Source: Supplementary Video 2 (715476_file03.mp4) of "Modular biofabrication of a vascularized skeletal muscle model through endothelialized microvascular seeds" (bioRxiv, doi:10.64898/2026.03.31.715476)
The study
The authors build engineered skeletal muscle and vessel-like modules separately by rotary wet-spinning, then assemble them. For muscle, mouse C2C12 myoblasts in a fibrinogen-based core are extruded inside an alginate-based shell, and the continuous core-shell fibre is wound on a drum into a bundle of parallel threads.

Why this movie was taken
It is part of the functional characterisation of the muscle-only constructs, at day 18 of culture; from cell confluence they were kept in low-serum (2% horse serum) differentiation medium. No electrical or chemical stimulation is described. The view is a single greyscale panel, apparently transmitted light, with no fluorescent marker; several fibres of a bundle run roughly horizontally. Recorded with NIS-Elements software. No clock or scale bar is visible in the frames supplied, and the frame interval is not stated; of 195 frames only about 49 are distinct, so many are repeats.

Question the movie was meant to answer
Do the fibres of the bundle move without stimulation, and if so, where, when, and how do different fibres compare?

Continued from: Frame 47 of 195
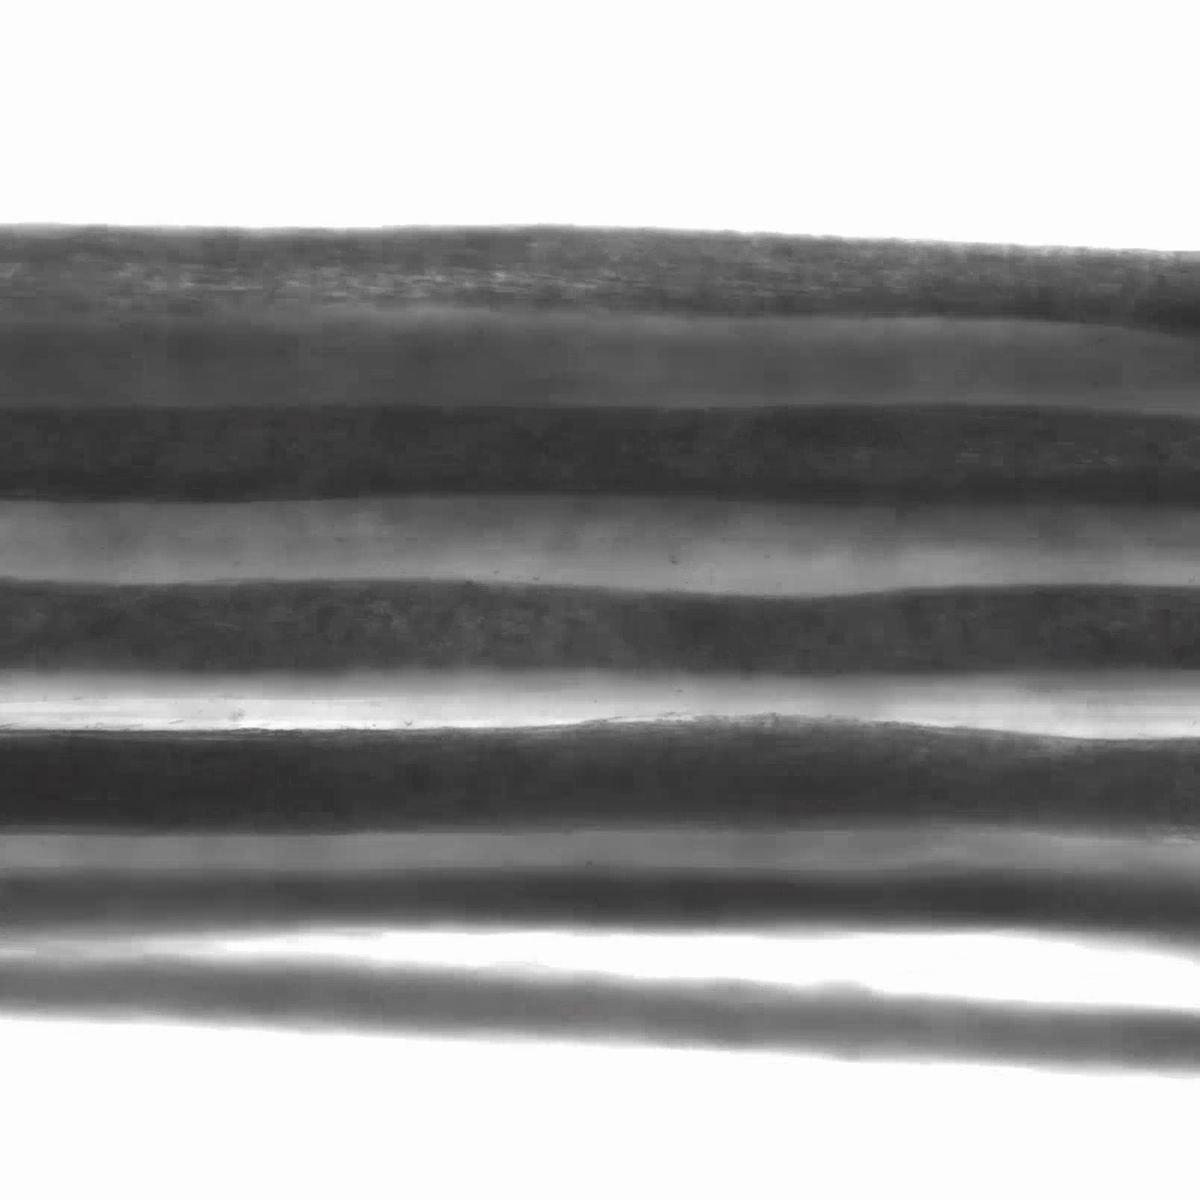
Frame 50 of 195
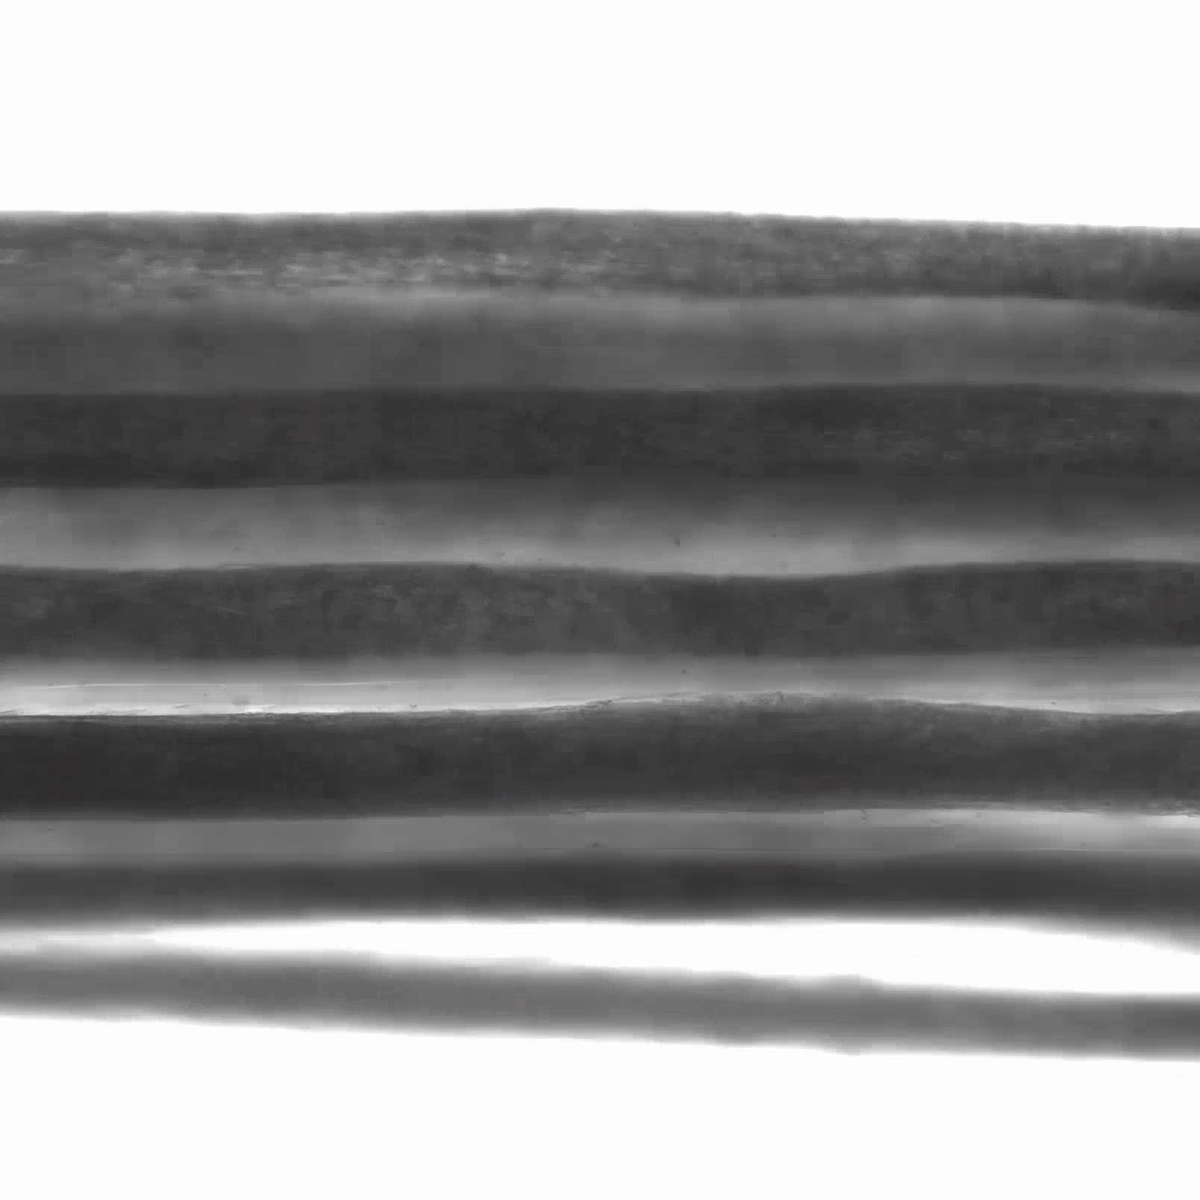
The bundle contracts again, most simply because the myotubes have recovered and depolarised once more without applied stimulation. After the recoil the threads settle for two frames, and in the second of these the topmost thread's right end is already lifting while the others still sink; then all jerk upward together. The same early lift came before the second and third twitches, so the pull probably again starts at or near that end. The jerk follows the recoil by three frames, as it did before the third and fourth twitches, so recovery after relaxation may help set when the next twitch comes, even though the preceding pull lasted much longer.

The upper four threads rise about twice as far at the right end as at the left. The fifth moves roughly two thirds as far as the fourth there, reopening the space between them, while the sixth rises much less at its left end than at its right. Specks slip rightward more in the lower bundle than near the top. That gradient fits rotation about restraint to the left better than local shortening, so which myotubes generate the force remains unknown. The fourth's lower edge sharpens again, suggesting reversible tilt or depth movement.

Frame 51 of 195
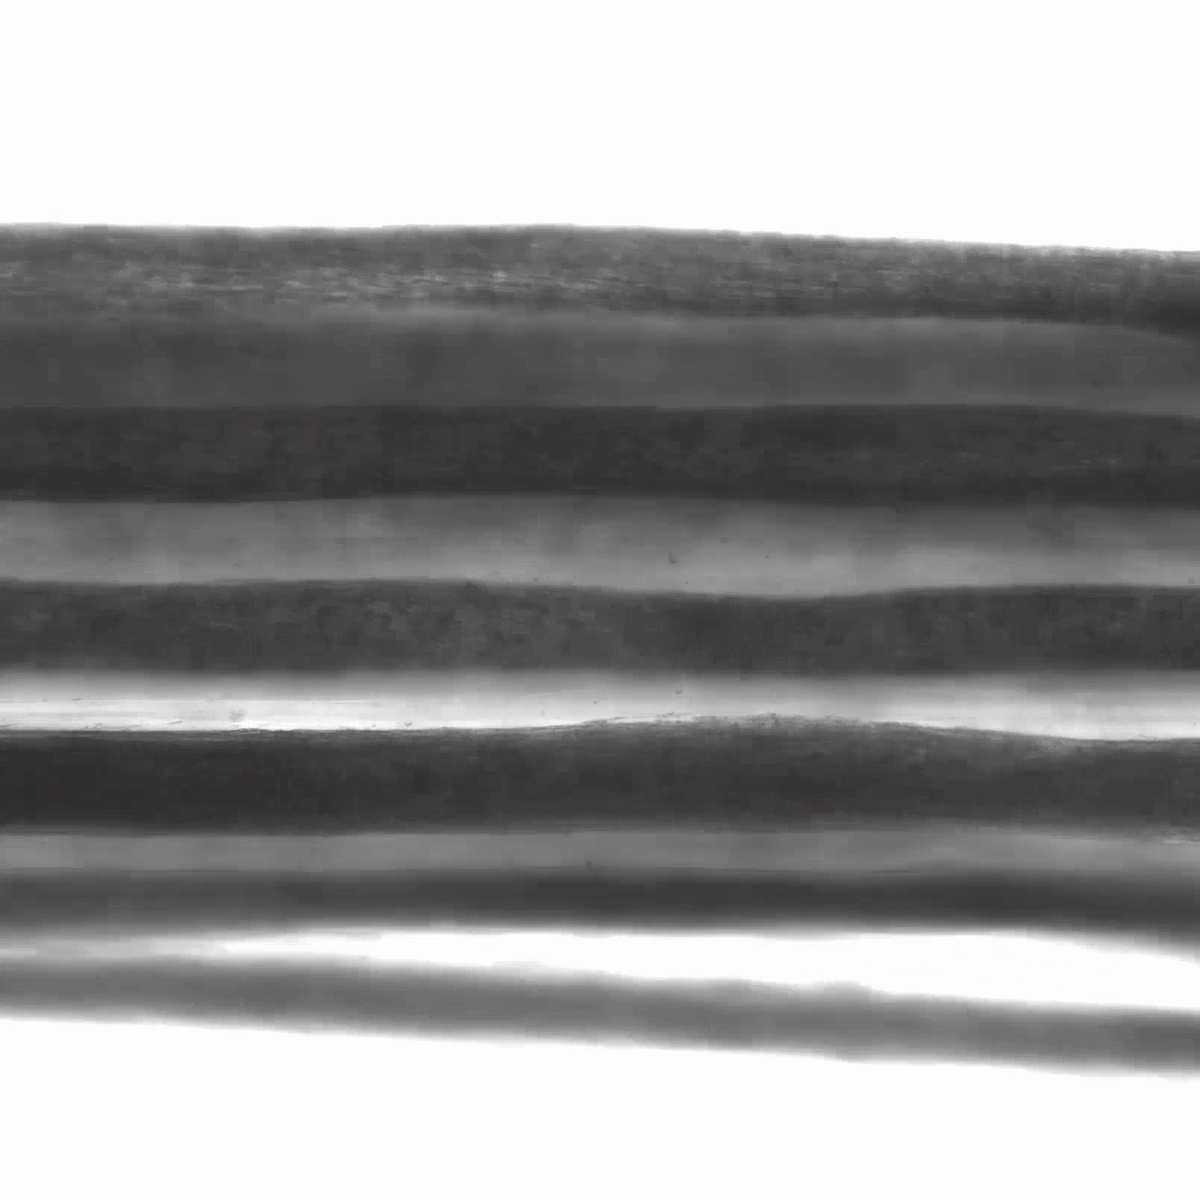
The bundle relaxes straight after this jerk, so the myotubes have probably gone back to brief single twitches after the longer, renewed pull that followed the fourth jerk. Most of the return takes one step, as did the rise, leaving only a small settling tail, probably viscous creep of the gel once cross-bridges have let go.

The upper four threads swing back about twice as far at the right end as at the left, and specks slip leftward, more below the third thread than near the top. Turning about restraint beyond the left edge would give both, so these threads may be carried passively by myotubes shortening outside the view. The sixth turns similarly about its much less mobile left end, while the fifth mostly shifts without turning, closing its gap with the fourth.

The topmost thread keeps only about a sixth of its rise at the right, the fourth a fifth, and the fifth and sixth about 40 per cent, so the lower pair again trails the release. Unequal anchorage and viscous links explain this more simply than separate firing.

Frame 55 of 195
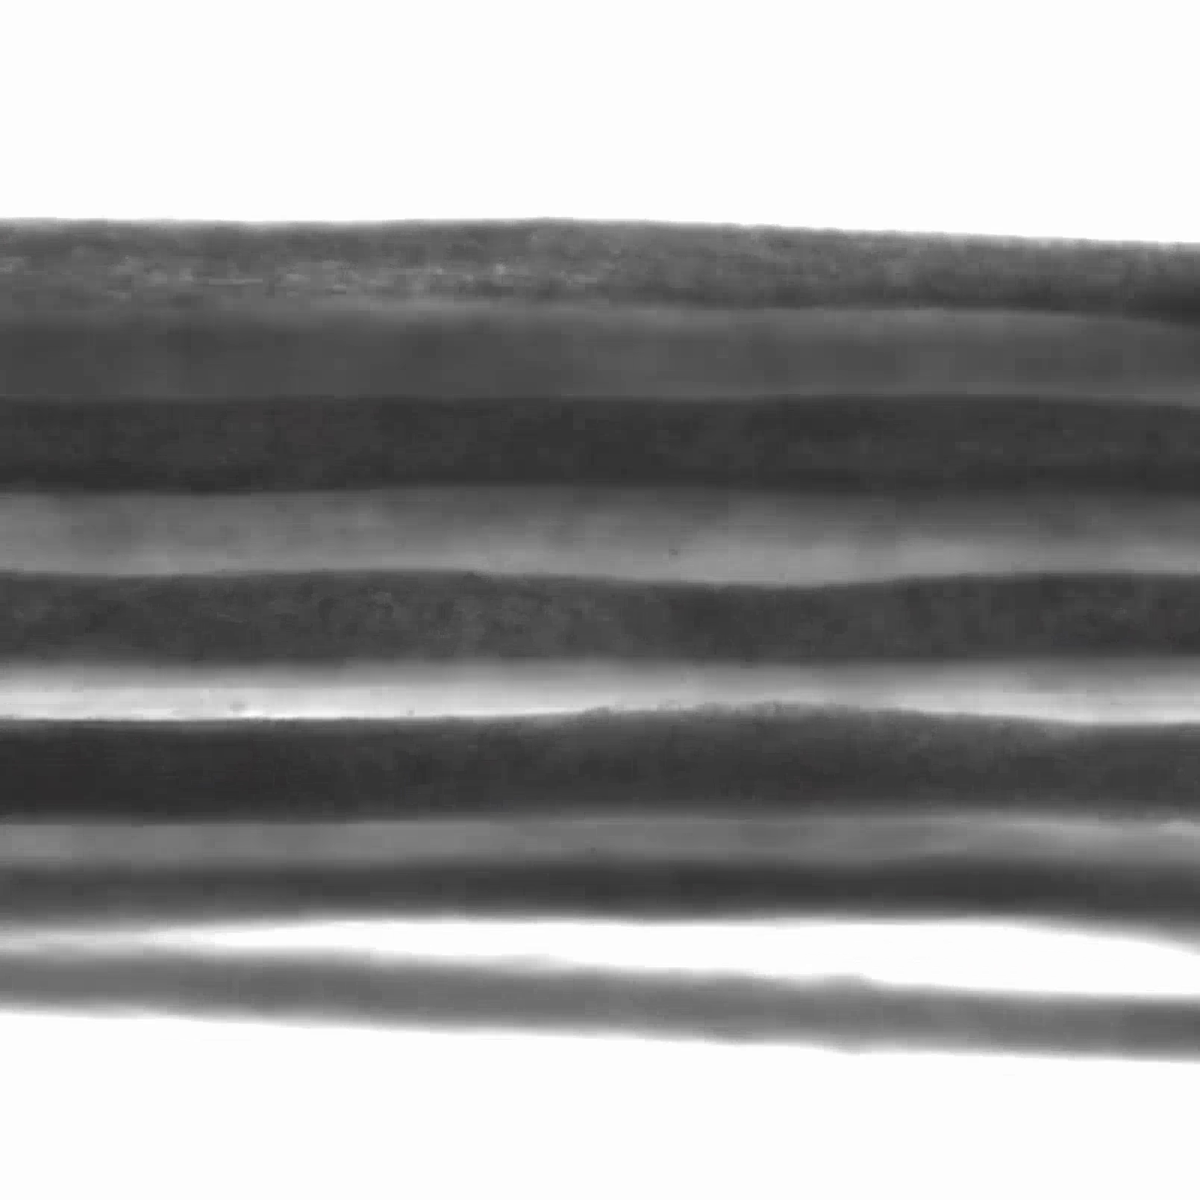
The bundle twitches again, and now the staggered spread of the pull shows plainly. After slight settling, the upper four threads jerk upward, farther toward the right end, the topmost farthest, while the fifth and sixth hardly rise, so the space between the fourth and fifth opens sharply. One step later the lower pair makes its rise, while the topmost has already lost nearly half of its own at the right; the third stays up and the fourth climbs further.

This is the order already glimpsed earlier: the topmost lifted first before several twitches, and in the first relaxation it sank while the lower pair was still rising. The same top-to-bottom sequence probably runs in every brief twitch, and this frame happens to sample it earlier in the rise than before. Loose, viscous coupling would delay the lower pair in this way; later firing of its own myotubes would also fit. Threads moving in opposite directions at once cannot be a plain stage shift.

The sixth's left end first dips slightly as the upper threads rise and then swings up almost as far as its right end, so it is not a fixed pivot. This jerk again comes four frames after the last.

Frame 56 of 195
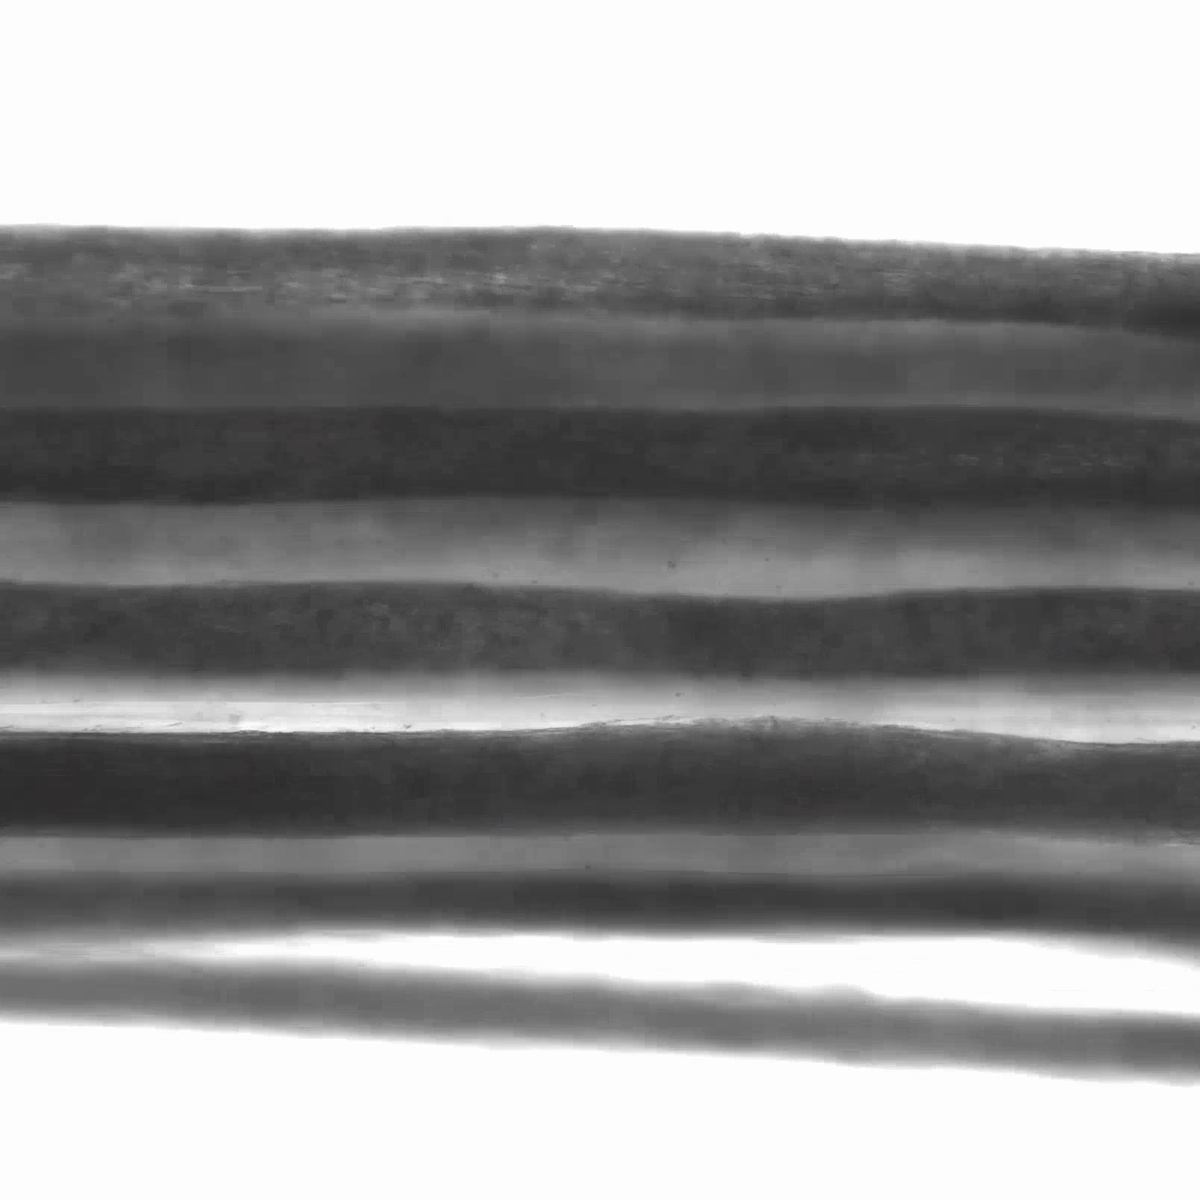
The bundle completes its relaxation from this twitch in one step, as expected if myosin lets go of actin and the stretched matrix and anchorage recoil. All six threads swing back farther toward the right end. The topmost moves least because it had already lost nearly half its rise a frame earlier, while the fourth and fifth fall further.

The fifth keeps nearly the same pace as the fourth, so the space between them barely narrows, unlike in the second and third relaxations. The lower pair has therefore been late on both limbs of the twitch: it rose after the upper threads, and it was still at its height when the topmost was already sinking. A soft, viscous link would delay both limbs in this way, without needing separate firing, although separate activity in the lower threads remains possible.

The sixth swings about twice as far at its right end as at its left, so it turns again. Specks slip slightly leftward, and fine streaks on the fourth thread's upper edge sharpen, consistent with rolling or settling back in depth. No local lengthening is resolved.

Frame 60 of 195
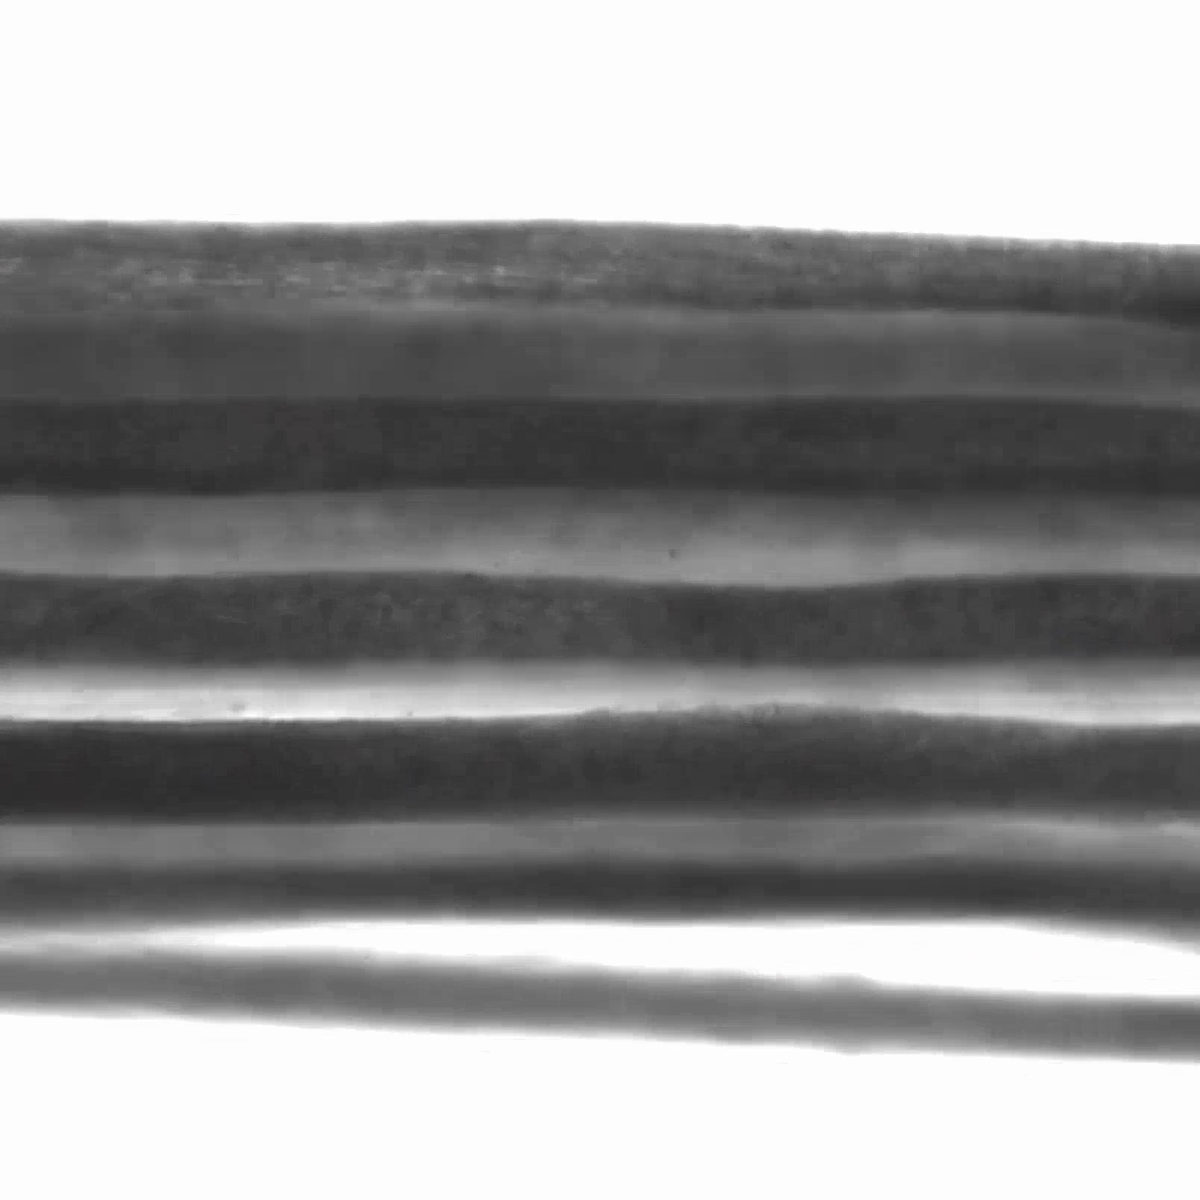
The bundle twitches again, and the pull reaches its two groups of threads in the same staggered order as in the last twitch. After two frames of slight settling, the upper four threads jerk upward, farther toward the right end, the topmost most of all, while the fifth and sixth shift only a little. One step later the lower pair makes most of its rise, while the topmost has already lost more than half of its own and the fourth stays up. The space between the fourth and fifth opens and brightens, then narrows.

This repeat favours a reproducible delay, such as slack or viscous coupling between the groups, or myotubes in the lower pair firing later. The threads stand slightly higher in the first step than at the same point of the last twitch, so this is a separate event caught slightly later in its course.

This jerk comes five frames after the last, not four. Because the twitch is much shorter than the gap between twitches and is sampled at a slightly different point each time, intervals of four and five frames may reflect one rhythm of between four and five. The fourth thread's surface streaks blur again, probably from tilt or depth movement.

